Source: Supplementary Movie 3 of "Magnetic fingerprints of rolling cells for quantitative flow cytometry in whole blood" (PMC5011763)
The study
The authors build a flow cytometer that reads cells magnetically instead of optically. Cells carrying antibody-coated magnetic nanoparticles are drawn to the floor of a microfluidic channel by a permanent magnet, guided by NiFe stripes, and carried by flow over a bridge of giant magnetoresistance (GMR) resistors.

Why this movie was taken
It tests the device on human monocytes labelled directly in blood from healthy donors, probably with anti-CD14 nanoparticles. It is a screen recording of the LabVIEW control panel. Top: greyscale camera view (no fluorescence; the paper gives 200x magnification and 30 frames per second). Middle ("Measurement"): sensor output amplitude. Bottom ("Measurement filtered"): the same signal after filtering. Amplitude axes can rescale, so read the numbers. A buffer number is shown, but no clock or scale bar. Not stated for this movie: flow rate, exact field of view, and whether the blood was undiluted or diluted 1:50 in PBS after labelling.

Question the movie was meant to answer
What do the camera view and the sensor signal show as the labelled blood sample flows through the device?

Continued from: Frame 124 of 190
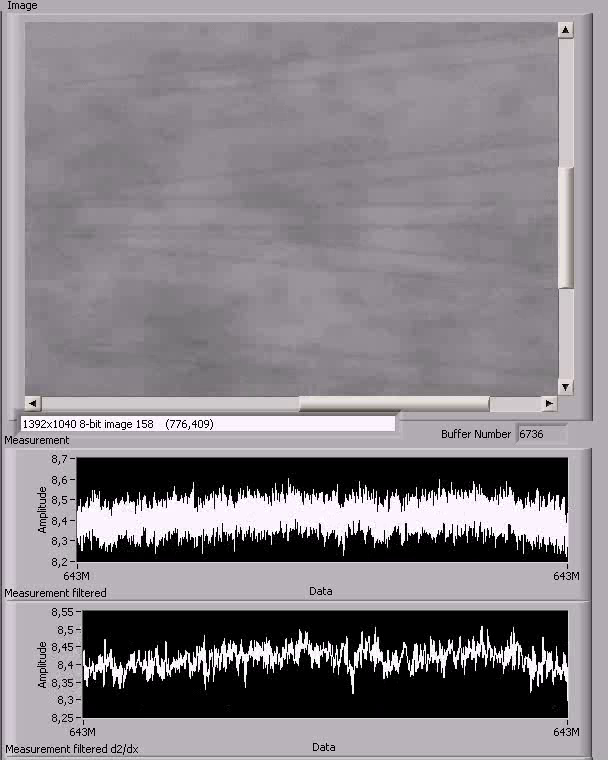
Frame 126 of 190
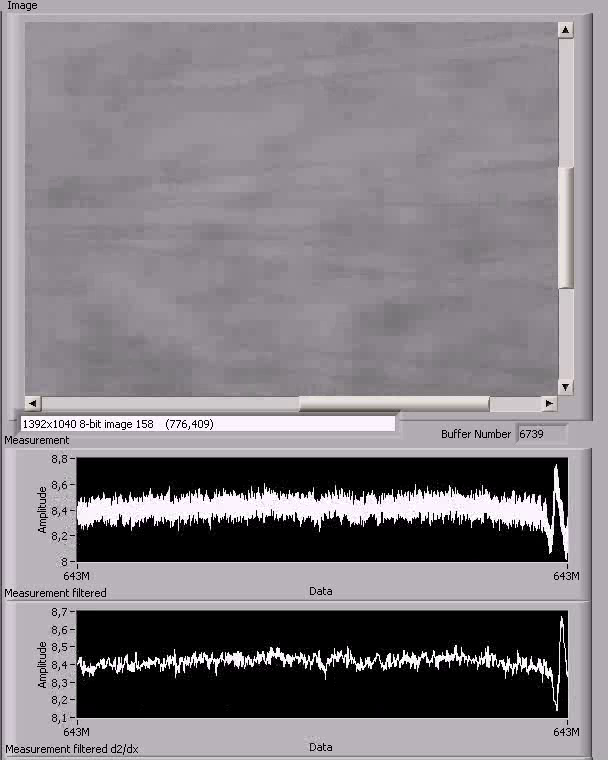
A fifth strongly magnetic carrier, most likely a nanoparticle-coated monocyte, is crossing the bridge, ending a silence of about 2.9 seconds. Within three buffers, about 0.1 second if they are camera images, the filtered signal falls to about 8.14, rises to 8.67 and turns down again. The less-delayed raw signal has already reached a second trough near 8.0, so only the final peak is missing from the four-lobed pattern. The ambiguous drop I noted was therefore probably its leading edge rather than noise.

Its first two filtered lobes nearly match the fourth carrier's in height, and its three raw extremes span roughly 0.07 second, a similar pace. This suggests a similar label load, height above the sensor and speed, although these can trade off: a more heavily coated cell riding higher could give the same signal.

Blood patches have moved on toward the converging ends of the guides, but the bridge is not in this view, so the carrier cannot be sought among them.

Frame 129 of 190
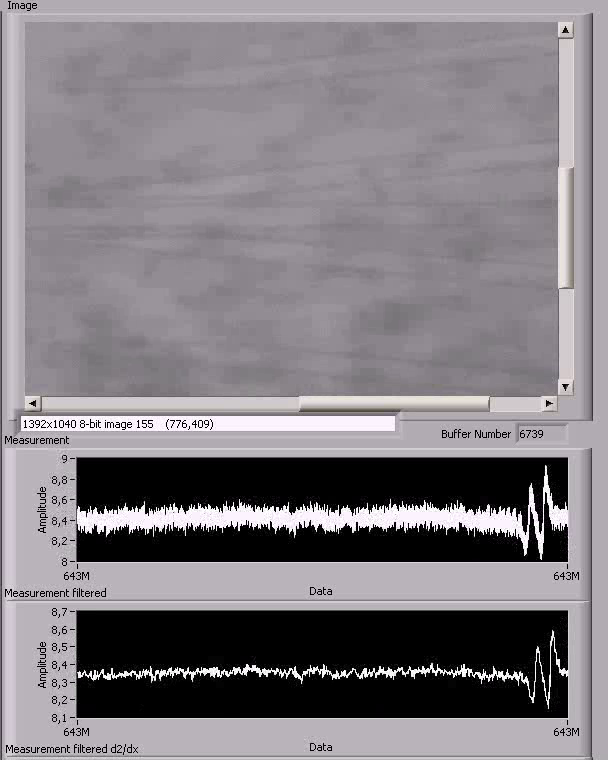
The fifth carrier has completed its crossing, giving the full down-up-down-up signal expected of one magnetic object, most likely a nanoparticle-coated monocyte, passing successive bridge elements. The raw trace runs from about 8.07 to 8.75, down to 8.02, up to 8.93, then back near 8.4 within roughly 0.03 second. Its four extremes span about 0.09 second, like the fourth carrier's. The prompt return shows no clear trailing material or lasting offset, so the carrier probably did not stick to the sensor, though little later signal is recorded yet.

The last peak is again taller than the first, as in the second, third and fourth carriers. This repeat makes unequal sensing elements the likeliest cause, since separate cells would hardly all sink by the same amount during the crossing. The filtered trace has been redrawn before its axis numbers, so its apparent lower baseline is not a magnetic change.

The camera stays on the same buffer while the trace advances about 0.1 second, and no sensor lies in its view, so the carrier cannot be identified among the blood cells.

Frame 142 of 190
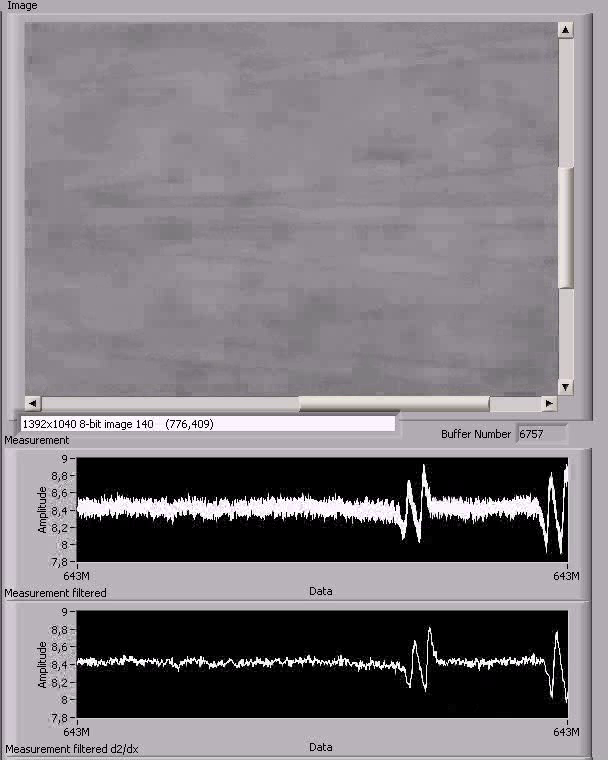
A sixth strongly magnetic carrier, probably another labelled monocyte, is crossing the bridge only about 0.6 second after the fifth, against silences of about 2.4 and 2.9 seconds before the fourth and fifth. Such uneven gaps are expected when sparse cells arrive at random, though loosely grouped cells could also do this. Its filtered signal falls to about 8.02, rises to 8.77 and falls again to about 7.97, while the less-delayed raw trace is already climbing its last peak.

Its lobes are spaced like the fifth carrier's, so the two travel at similar speed, but its first down-up swing is about 1.4 times larger. It therefore carries more nanoparticles or passes closer to the sensor. Between them the signal stayed near 8.4, confirming that the fifth carrier left no lasting offset and probably did not stick.

A dark patch lay over the converging guides as the new signal began, but the guides lead toward a bridge outside the view and similar patches are common. It cannot have been the cell then crossing the sensor.

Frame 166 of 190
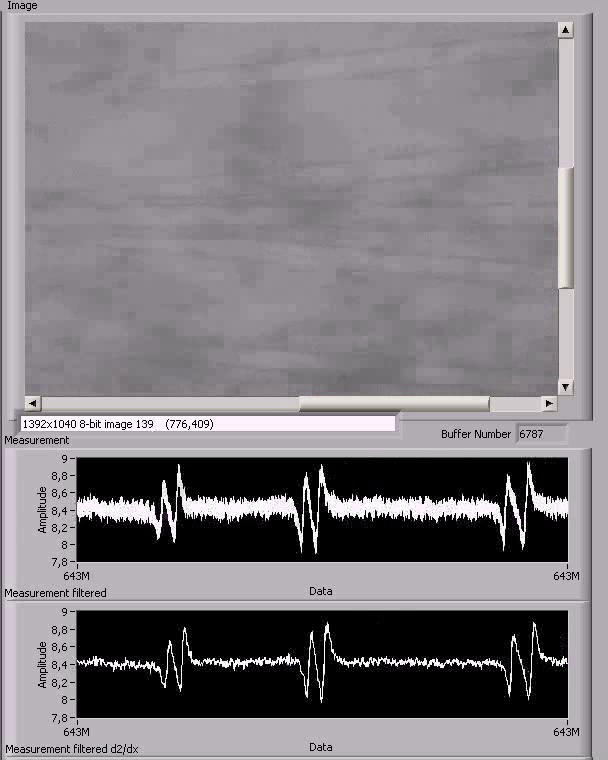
A seventh strongly magnetic carrier, probably another labelled monocyte, has crossed the bridge about 0.8 second after the sixth, so three have passed within roughly 1.5 seconds after silences of 2–3 seconds. Random arrival can still produce such a run.

The sixth carrier completed its four lobes, ending at about 8.87 in the filtered trace, and the signal returned to about 8.4, so it apparently did not stick. The seventh nearly matches its lobe heights (about 8.05, 8.73, 8.01, 8.87), suggesting a similar combination of label load and height. Yet its middle down-swing lasts about 1.5 times longer than the sixth's, and about 1.3 times the fourth's and fifth's, while its outer swings take about the same time. This carrier may have slowed briefly between sensing elements, perhaps by touching the floor or a neighbouring cell, or taken a different path.

In every four-lobed signal so far the last peak exceeds the first, which favours unequal elements. Blood patches keep moving along the guides, but none can be matched to either signal, because the bridge lies outside the view.

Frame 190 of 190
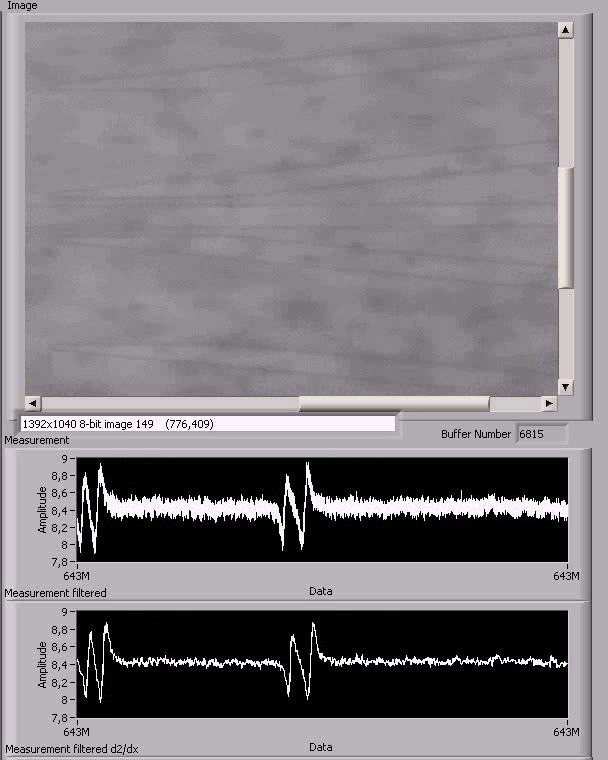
The seventh carrier has been swept off the bridge and none has followed, so the run of three ends with about 1.1 seconds of magnetically quiet blood. Its four-lobed record scrolls back, and the filtered signal stays near 8.4 afterwards. It therefore left no lasting offset, and the slowing I suggested was probably brief contact, not capture. A small late rise to about 8.5 has no opposite lobe and is probably noise.

Small dark patches, probably unlabelled blood cells or groups of them, keep moving along the fixed guides toward their converging ends, while the bridge beyond records no response.

Overall, the bridge has recorded seven strong signals in roughly 10 seconds, six with the same four-lobed order. That supports sparse, irregularly arriving magnetic carriers, most likely labelled monocytes, detected one by one among mostly silent cells. The movie cannot prove their identity, because clumps could look similar and the camera shows the guides, not the sensor, so no cell could be matched to a signal. With the flow rate unknown, it also gives no monocyte concentration or fraction missed.

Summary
Anti-CD14 nanoparticles (the probable label) should coat monocytes and leave most blood cells unlabelled. A magnet draws coated cells to the channel floor, NiFe stripes guide them, and each cell's stray field unbalances the GMR bridge, reversing sign as it passes successive elements.

Times assume that buffers are camera images at 30 per second, which makes the movie about 12.6 seconds long and each trace about 2 seconds. Blood first passed without a clear magnetic event. Three carriers crossed between about 2.9 and 4.6 seconds, then after about 2.4 quiet seconds a fourth crossed at about 7 seconds. After roughly 2.9 more, the fifth, sixth and seventh crossed at about 10, 10.6 and 11.5 seconds, and the last 1.1 seconds were quiet. Six carriers gave the same down-up-down-up signal, always with a taller last peak, which suggests unequal sensing elements. Their extremes spanned about 0.06–0.11 second. The signal returned near 8.4 each time, so none visibly stuck. Roughly 2.8 seconds between the first two displays were not shown.

The camera shows blood moving along the guides toward their converging ends, at about 4% of the view's width per buffer, so it crosses the view in a little under a second.

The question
The movie answers it partly. The sensor clearly resolves seven strong, separate magnetic passages while blood streams past with little magnetic response (frames 2, 54–56, 126–129, 142 and 166; the last two carriers remain in frame 190). Quiet stretches in frames 46 and 106 show the background of noise and slow drift. The camera shows soft, moving patches over the fixed converging guides but no sensor. In the paper's companion movie of cell focusing, with matching guides, labelled cells run along the central guide to a bridge well beyond the guide tips. The cell behind a signal has therefore probably left this view, and no monocyte stands out on the guides. Repeated waveforms support single labelled monocytes, but clumps, doublets or another labelled cell type could look the same. Without an unlabelled control, flow rate or independent count, specificity, concentration and missed cells remain unknown.

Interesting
1. Carriers do not all cross at the same pace. The second signal's extremes spanned only 0.06 second, against 0.08–0.11 for the other five four-lobed signals, and the seventh's middle down-swing was 1.3–1.5 times longer than those of the fourth to sixth. The second may have ridden higher in faster flow; the seventh may have been slowed by rolling, floor contact or red-cell collisions. Different paths could explain both. Confidence is low to moderate. Faster imaging of the bridge itself, synchronised with the sensor, at several flow rates and with adhesion blocked, would test this.

2. The sixth carrier's first swing was about 1.4 times the fifth's at similar lobe spacing. CD14 density, cell size or bound platelets might alter label load, but height above the sensor could explain it equally. The difference is clear, its cause uncertain. Sorted classical and non-classical monocytes, with height measured, would separate these.

3. Carriers arrived in runs, with three in about 1.5 seconds after long gaps. Loose cell groups or guide-induced queuing are possible, but seven events fit chance. Confidence is low. Hundreds of intervals should be compared with random arrival, with and without the guides.

